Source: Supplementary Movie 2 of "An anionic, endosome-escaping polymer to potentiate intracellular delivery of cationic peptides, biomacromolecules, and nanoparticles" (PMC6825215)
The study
The authors use an anionic, pH-responsive polymer, poly(propylacrylic acid) (PPAA), with positively charged cargo such as cell-penetrating peptides, and test in cultured cells how the two interact with cells when given together or one after the other.

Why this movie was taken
It is the sequential-treatment case; companion movies show polymer and peptide given pre-mixed, and peptide alone. Live primary human coronary artery vascular smooth muscle cells are filmed by time-lapse confocal microscopy. They receive rhodamine-labelled PPAA (red, 2.5 µM) for 30 min, then Alexa-488-labelled YARA-MK2i peptide (green, 10 µM) for 30 min. Red and green overlap appears yellow. The blue channel is not explained for this movie; it is probably a nuclear stain. Single panel, no printed labels, clock or scale bar. The description gives one image every 10 s for an hour, starting immediately before treatment; the methods give a different rate (two per minute) and a longer period, so exact frame times are unsure.

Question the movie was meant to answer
Where do the polymer and the peptide go, on or in the cells, and how soon after each is added?

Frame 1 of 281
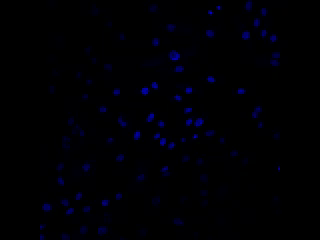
These are living smooth muscle cells from the human coronary artery wall, growing attached to a dish. Their membranes carry a net negative charge, largely from sulfated proteoglycans and sialylated glycoproteins, and they continually internalise membrane and fluid into endosomes that acidify. In other work, cationic peptides such as YARA-MK2i, a cell-penetrating sequence joined to an inhibitor of the kinase MK2, bind this surface, enter by endocytosis and mostly stay trapped in vesicles. PPAA is anionic at neutral pH, but as endosomes acidify its carboxylates become protonated, making it hydrophobic and able to disrupt membranes. Giving PPAA first asks whether an anionic polymer can associate with an anionic cell surface by itself, and whether polymer already there changes how much peptide the cells then gather.

The cells are at their untreated baseline: neither rhodamine-PPAA nor Alexa-488-peptide is detectable on them or in the medium, so later signal can be attributed to the added molecules. Only compact, separated bodies show, probably stained nuclei, while cytoplasm and cell borders are essentially unseen. Their uneven brightness probably reflects differences in focus or dye loading; a few small, intense ones could be condensed nuclei of dying cells, but one frame cannot establish that.

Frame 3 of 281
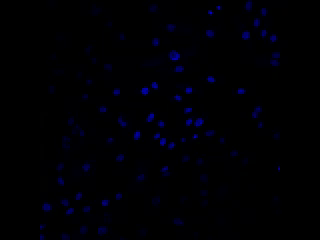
The cells are still at their untreated baseline: no rhodamine-PPAA or Alexa-488-peptide signal appears on them or in the medium around them. Nothing has visibly changed, but this cannot be read as cell behaviour, because the file shows each recorded image for about three frames and frames 1 to 3 appear to repeat a single image. The unchanging nuclei therefore say nothing yet about whether the cells crawl, or whether the small, intense bodies are dying cells. Spread, adherent smooth muscle cells crawl slowly in other work, so little movement would be expected over such a time anyway. The polymer either has not yet been added or has not built up to a detectable level, and this single dark image is the reference for timing its arrival.

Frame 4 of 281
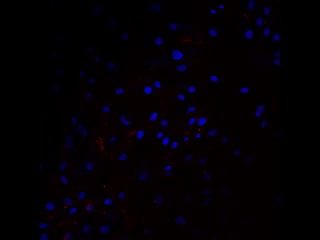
Rhodamine-PPAA has reached the cells and is already collecting on some of them, so an anionic polymer can associate with these cells without any cationic peptide. Its signal, absent one frame earlier, now forms faint streaks and specks beside nuclei, and a barely detectable haze suggests some polymer in the medium. If frames are evenly spaced, this took tens of seconds at most, which favours adsorption to cell surfaces or nearby matrix over accumulation in endosomes, although the images cannot resolve which side of the membrane it is on. Hydrophobic contacts through the propyl groups, or binding to local positively charged or protein-rich patches, could overcome charge repulsion; that is a guess.

Binding is uneven: some cells have bright patches while many show none, perhaps because mixing is incomplete. All nuclei shifted together and brightened, so the dish or focus probably moved during addition, rather than the cells migrating. No clear peptide signal is present.

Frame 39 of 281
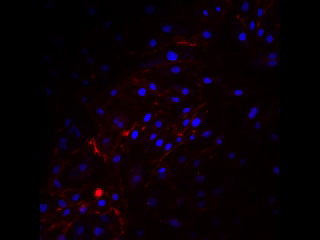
The smooth muscle cells keep gathering rhodamine-PPAA, mostly at sites it had already reached. Streaks beside nuclei intensify and extend into thin lines that seem to follow cell edges or elongated processes. About two-thirds of this interval's gain comes by frame 21, then the rate falls, as expected if the most accessible sites fill first. This pattern favours adsorption to plasma membrane or pericellular matrix. A weaker, diffuse polymer haze also begins to build over many cell bodies, faster than in the medium. It could be early endocytosis or polymer on the membrane above and below, and no vesicles are resolved.

Binding remains uneven, and several cells with sharp, bright nuclei carry little polymer. That weakens my earlier suggestion of incomplete mixing and points to differences in cell surface or matrix, with focus contributing.

A rounded, polymer-rich body without visible nuclear stain rests by a cell edge at frame 16, then is replaced by a similar body in another cluster from frame 19, probably the same dead cell or fragment carried by flow. It first looks like a ring, then filled, which could mean polymer entry or a focus change. Alexa-488-peptide remains undetectable.

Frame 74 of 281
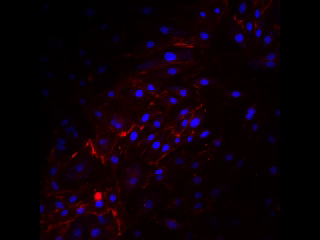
The smooth muscle cells are still gaining rhodamine-PPAA at sites they had already labelled. Polymer on their edges and processes stands out about half as strongly again as at frame 39, so binding has slowed from its first minutes but is far from saturated. Some of the brightening could be focus, since the nuclei brighten too. Poorly labelled neighbours gain little at their edges, so the sites remain unevenly distributed, and persistence at each site suggests stable adsorption to membrane or pericellular matrix.

A short, isolated streak near a cell edge, faint and shifting in earlier frames, settles and brightens by about frames 49–58. It is probably an aggregate or fibre landing from the medium. A bright speck that crosses the field around frames 58–69 shows that such material is moving past.

Polymer haze also grows over many cell bodies and is clearest around the nuclei of large cells, including a binucleate-looking one. Endocytosis is plausible, but polymer on the overlying membrane would look similar, and distinct vesicles are not resolved. The rounded, polymer-filled body stays beside the same nucleus, so it has probably attached. The peptide remains undetectable.

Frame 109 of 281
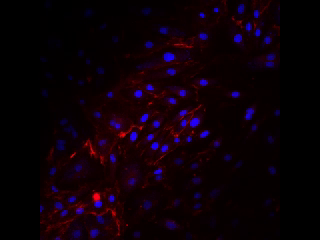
The smooth muscle cells continue to gain rhodamine-PPAA, now slowly, on the same edges, processes and patches, where it stands out by roughly a seventh more than at frame 74. Poorly labelled neighbours do not catch up, so polymer is not visibly spreading from cell to cell. Filling of the available sites could explain the slower gain. Depletion of free polymer is unlikely, because the haze in the medium does not fall. Bright specks cross the field in a shared direction and mostly do not stay, as aggregates carried by flow would.

The diffuse polymer haze over cell bodies also creeps upward without condensing into a clear perinuclear vesicle population. This fits slow endocytosis in many cells, though surface polymer could contribute.

Apart from a slight common drift, a few cells remodel: one nucleus beside a labelled border narrows and lengthens, and another shifts by about half a nuclear diameter relative to its neighbours, probably as the cells adjust their shape or crawl. The rounded body stays beside the same nucleus. Peptide is still undetectable, which fits the polymer-only phase if frames are about 10 s apart.

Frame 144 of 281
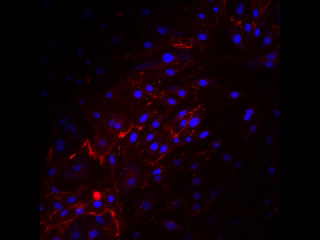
The smooth muscle cells keep adding rhodamine-PPAA at a slow, steady pace. Polymer remains on the same edges, processes and patches, standing out by about a tenth more than at frame 109, and poorly labelled neighbours still do not catch up. The sites are therefore stable but not completely filled. The haze of free polymer in the medium has not declined, so supply is not visibly running out.

Polymer is not washing off noticeably. The haze over many cell bodies also rises a little, though it stays diffuse and forms no clear cluster of vesicles. Endocytosis is therefore slow, or delivers polymer to compartments too small to resolve at this magnification.

The cells make only small adjustments. The narrowed nucleus beside a labelled border keeps its elongated shape, so that was a lasting change, probably from cell spreading or tension. Bright specks still drift past cells and mostly leave, as passing aggregates would.

Alexa-488-peptide is still undetectable, so the cells will meet it with polymer already settled on them.

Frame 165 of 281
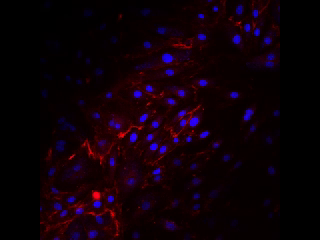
The smooth muscle cells are still gaining rhodamine-PPAA very slowly on the same edges, processes and patches, with no spread to poorly labelled neighbours. Binding never quite levels off in the polymer phase. The polymer coat has outlasted many minutes of normal membrane turnover, which suggests firm adsorption to membrane or matrix, or replacement as fast as it is lost. The haze over cell bodies, now well above that of the medium, still does not gather into distinct vesicles.

One speck behaves differently from the passing aggregates. It approaches a polymer-labelled patch between nuclei, merges with it by about frame 148, and the patch stays brighter there through frame 163. It was probably an aggregate captured by existing polymer or sticky matrix, so some of the coat can grow by accretion of particles; transport of a vesicle inside a cell could look similar.

Nuclei keep their shapes, so the cells show no sign of acute damage. Peptide is still undetectable.

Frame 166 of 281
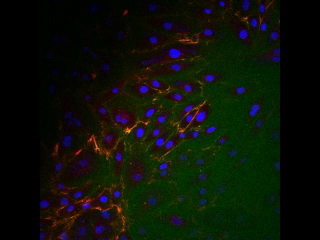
Alexa-488-peptide has reached the cells and is already concentrating on the surface-bound rhodamine-PPAA. Polymer-lined edges and patches become double-labelled within one recorded image, about 30 s at most if frames are 10 s apart, with more peptide signal than the surrounding medium. Electrostatic pairing of cationic peptide with the polymer's carboxylates probably drives this capture, so the settled polymer acts as a docking layer. In the companion peptide-alone movie, cell edges do not light up like this, so thin edges that gain peptide here probably carry a little polymer.

The polymer haze in the medium drops sharply in the same step, while bound polymer hardly changes. The polymer solution was therefore probably replaced or diluted, and the coat survived it.

The cell bodies stand out as darker shapes against peptide-filled medium, so bulk entry has not occurred. They keep their polymer haze while free polymer falls, so that haze belongs to the cells and is probably partly internalised. One compact polymer streak gains little peptide. Peptide haze is weak in one sector of the field, as in companion movies, which favours a tilted focal plane or uneven illumination over incomplete mixing.

All nuclei shifted together, so the dish probably moved. The rounded polymer-filled body is gone, so my view that it had attached was too strong; fluid flow probably dislodged it.

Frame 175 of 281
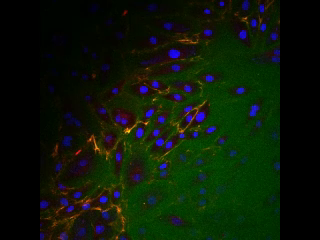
The smooth muscle cells hold more Alexa-488-peptide on their settled rhodamine-PPAA. Most of the capture happened on arrival, and over these nine frames peptide on the same edges and patches rises by about a third without spreading. Peptide in the medium rises by the same proportion, so the gain is mainly what a growing supply, as the added peptide mixes in, would produce; it need not mean new pairing sites. A polymer speck beside one nucleus becomes clearly double-labelled; it is probably on the surface, although an endosome cannot be excluded.

The cell bodies still exclude the peptide, and their nuclei show no clear sign of it, so binding outpaces any visible entry. The compact polymer streak stays almost peptide-free beside well-loaded patches, perhaps because it is densely packed or shielded.

Bound polymer itself changes little here, although it is no longer being added to, as expected once most free polymer has left the medium. Some dim nuclei lie under strong peptide haze and others under weak haze, so the uneven haze is not set by the cells.

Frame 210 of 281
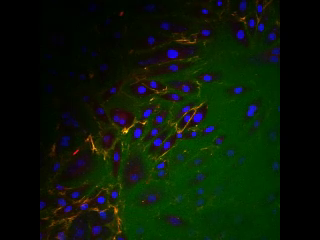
The smooth muscle cells have largely finished loading Alexa-488-peptide, and the balance on their borders now shifts mainly because rhodamine-PPAA signal fades. Averaged over all polymer-lined edges, peptide stays nearly flat, as it does in the medium, while polymer stands out roughly a seventh less than at frame 175. Only the thickest deposits along borders between closely packed cells gain a few per cent more peptide, perhaps by slow diffusion into them. The polymer loss could be bleaching, desorption with no free polymer to replace it, or dimming of rhodamine by bound peptide. The peptide-poor haze over cell bodies fades too, so peptide binding cannot be the whole cause.

That haze, strongest in the binucleate-looking cell, stays peptide-poor. Polymer exposed on the overlying membrane should have captured peptide, so this fits entry before peptide arrived, although distinct endosomes remain unresolved. The compact polymer streak also still resists peptide.

Most cell bodies still exclude peptide. One elongated cell becomes darker against the medium while its nucleus sharpens, so it probably thickened or came into focus. Surface retention therefore continues without visible bulk entry.

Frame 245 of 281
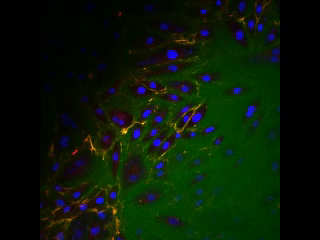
The smooth muscle cells hold a steady load of Alexa-488-peptide: their polymer-lined borders and patches stay double-labelled, with no clear further gain or spread. Accessible carboxylates may now be close to balance with free peptide. Plenty remains in the medium, so gross depletion is unlikely to be the limit. The rhodamine-PPAA signal on the same borders continues to fade by about a tenth, so bound peptide does not fall in step with it. Bleaching or slow loss of polymer could both explain this.

Complexes are not visibly leaving the surface for the cell interior. The perinuclear polymer haze persists in several large cells but still lacks clear peptide signal, which fits polymer internalised earlier. The compact polymer streak also still excludes peptide.

A single double-labelled speck drifts steadily past the cells from about frame 211 to 244, crossing over borders and nuclei without sticking. It is probably a polymer–peptide aggregate in the medium, so bound complexes at borders do not catch everything that touches them. Cell bodies and nuclei still exclude peptide and keep their shapes, apart from a slight common drift, so there is no visible sign of membrane rupture.

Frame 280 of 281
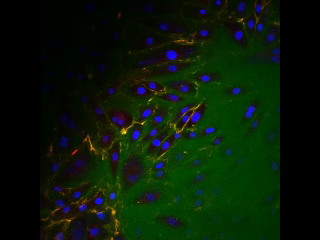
One smooth muscle cell at the edge of the polymer-rich cluster fills with Alexa-488-peptide. Its nucleus and cytoplasm brighten together from about frame 260, and within roughly 2 min (if frames are 10 s apart) the nucleus goes from under half to about three-quarters of the surrounding medium's signal, reaching about 85% by frame 280. Neighbouring cells and nuclei stay dark. The cell's borders and polymer signal hold steady and its nucleus stays in place, so a focus change is an unlikely cause. Diffuse filling that approaches but does not exceed the medium, with no vesicle stage, fits a plasma membrane that has become leaky. Whether the cell is dying, and whether polymer, peptide or imaging light caused it, is not shown. Endosomal escape cannot be excluded.

Elsewhere the polymer-lined borders remain double-labelled without clear spread. Polymer fades slightly further while peptide holds, so patches look more peptide-rich; the compact streak still excludes peptide. In one elongated cell, a double-labelled speck near its tip persists beside grainy, peptide-poor polymer. It could be a surface complex or an early endosome.

Most cell bodies still exclude peptide, so surface retention dominates.

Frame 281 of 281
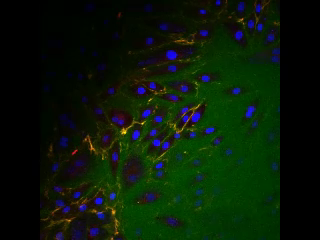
The smooth muscle cells show nothing new in this last step, which appears to repeat the image already shown at frame 280 and so adds no independent evidence. Rhodamine-PPAA and Alexa-488-peptide remain together on the same borders and patches. The peptide-filled cell beside the polymer-rich cluster still carries signal in nucleus and cytoplasm; its gradual rise before this, rather than this frame, shows that it was not a flicker.

The movie therefore ends with polymer held mainly at cell edges or in pericellular matrix, where it captured peptide within one recorded image of its arrival and kept it. The fainter polymer over and around nuclei, probably internalised earlier, remains peptide-poor, so any endosomal meeting of the two is not visible here. My statements that cell bodies exclude peptide apply only where bright medium surrounds them; in the dark region, exclusion cannot be judged. Later uptake remains possible, since endocytosis of surface complexes may outlast this recording.

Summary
Human coronary artery smooth muscle cells provided an unevenly distributed set of sites that held anionic PPAA, which then captured the cationic MK2-inhibitor peptide. Times assume 10 s per frame. Each recorded image fills about three frames, so real sampling is about every 30 s, matching the methods. PPAA was first visible at frame 4 (about 30 s), collecting in streaks at cell edges or in pericellular matrix. About a third of its eventual border contrast was present by frame 21 (about 3 min) and four-fifths by frame 109 (about 18 min), with slow gain until frame 165. A diffuse haze also built over many cell bodies, probably partly internalised polymer.

At frame 166 (about 27 min), peptide appeared in the medium and on the polymer-lined borders within one recorded image, while free polymer dropped and bound polymer stayed. Electrostatic pairing with PPAA's carboxylates probably drove the capture. Peptide on borders rose with its supply until about frame 175 (about 29 min), then held nearly level, while polymer signal slowly faded, perhaps from bleaching or loss. At the end (about 47 min), complexes remained mainly at borders, and most cell bodies that could be judged still excluded peptide. One cell filled with peptide from frame 260. PPAA's known acid-triggered membrane disruption (PMC5675098) was not shown acting here.

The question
PPAA went first to cell borders and surface-associated patches (absent in frame 3, visible in frame 4, established by frame 39) and stayed there through frame 165. Peptide joined it between frames 165 and 166. The movie answers clearly that peptide is held where polymer has already settled, and partly where each molecule lies. It cannot separate membrane from matrix, or confirm endosomes. Peptide entry is seen in one cell (frames 260–281), by an unknown route. Each delay is at most one image interval, about 30 s, but addition times are not marked. In the companion peptide-alone movie, cells exclude peptide and show no comparably bright borders, which supports polymer as the docking layer; total peptide per cell was not compared.

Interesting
1. Closely packed cells carry polymer along shared borders, while several isolated cells, sharply outlined by peptide-filled medium, carry little. PPAA may bind contact-associated matrix rather than membrane generally. Confidence is moderate, because the focal plane seems tilted. Fibronectin and collagen staining, decellularised matrix and z-stacks would test this.

2. Peptide does not reach all polymer. The haze within peptide-excluding cell bodies survived when free polymer left the medium, suggesting polymer internalised earlier; confidence is moderate. A compact streak, probably a settled aggregate, also stays almost peptide-free, perhaps because it is dense or shielded; its cause is a guess. Endosomal markers, uptake at 4 °C and surface quenching of rhodamine would test the first. Small charged dyes and higher-resolution imaging would test the second.

3. One cell beside the polymer-rich cluster fills with peptide, in nucleus and cytoplasm together, to about 85% of the medium's signal. A leaky plasma membrane is the likeliest reading, with moderate confidence; its cause is unknown, and no whole-cell filling was seen in the peptide-alone movie. A cell-impermeant DNA dye, a galectin reporter of endosome damage and an imaging-light control could distinguish leak, escape and phototoxicity.

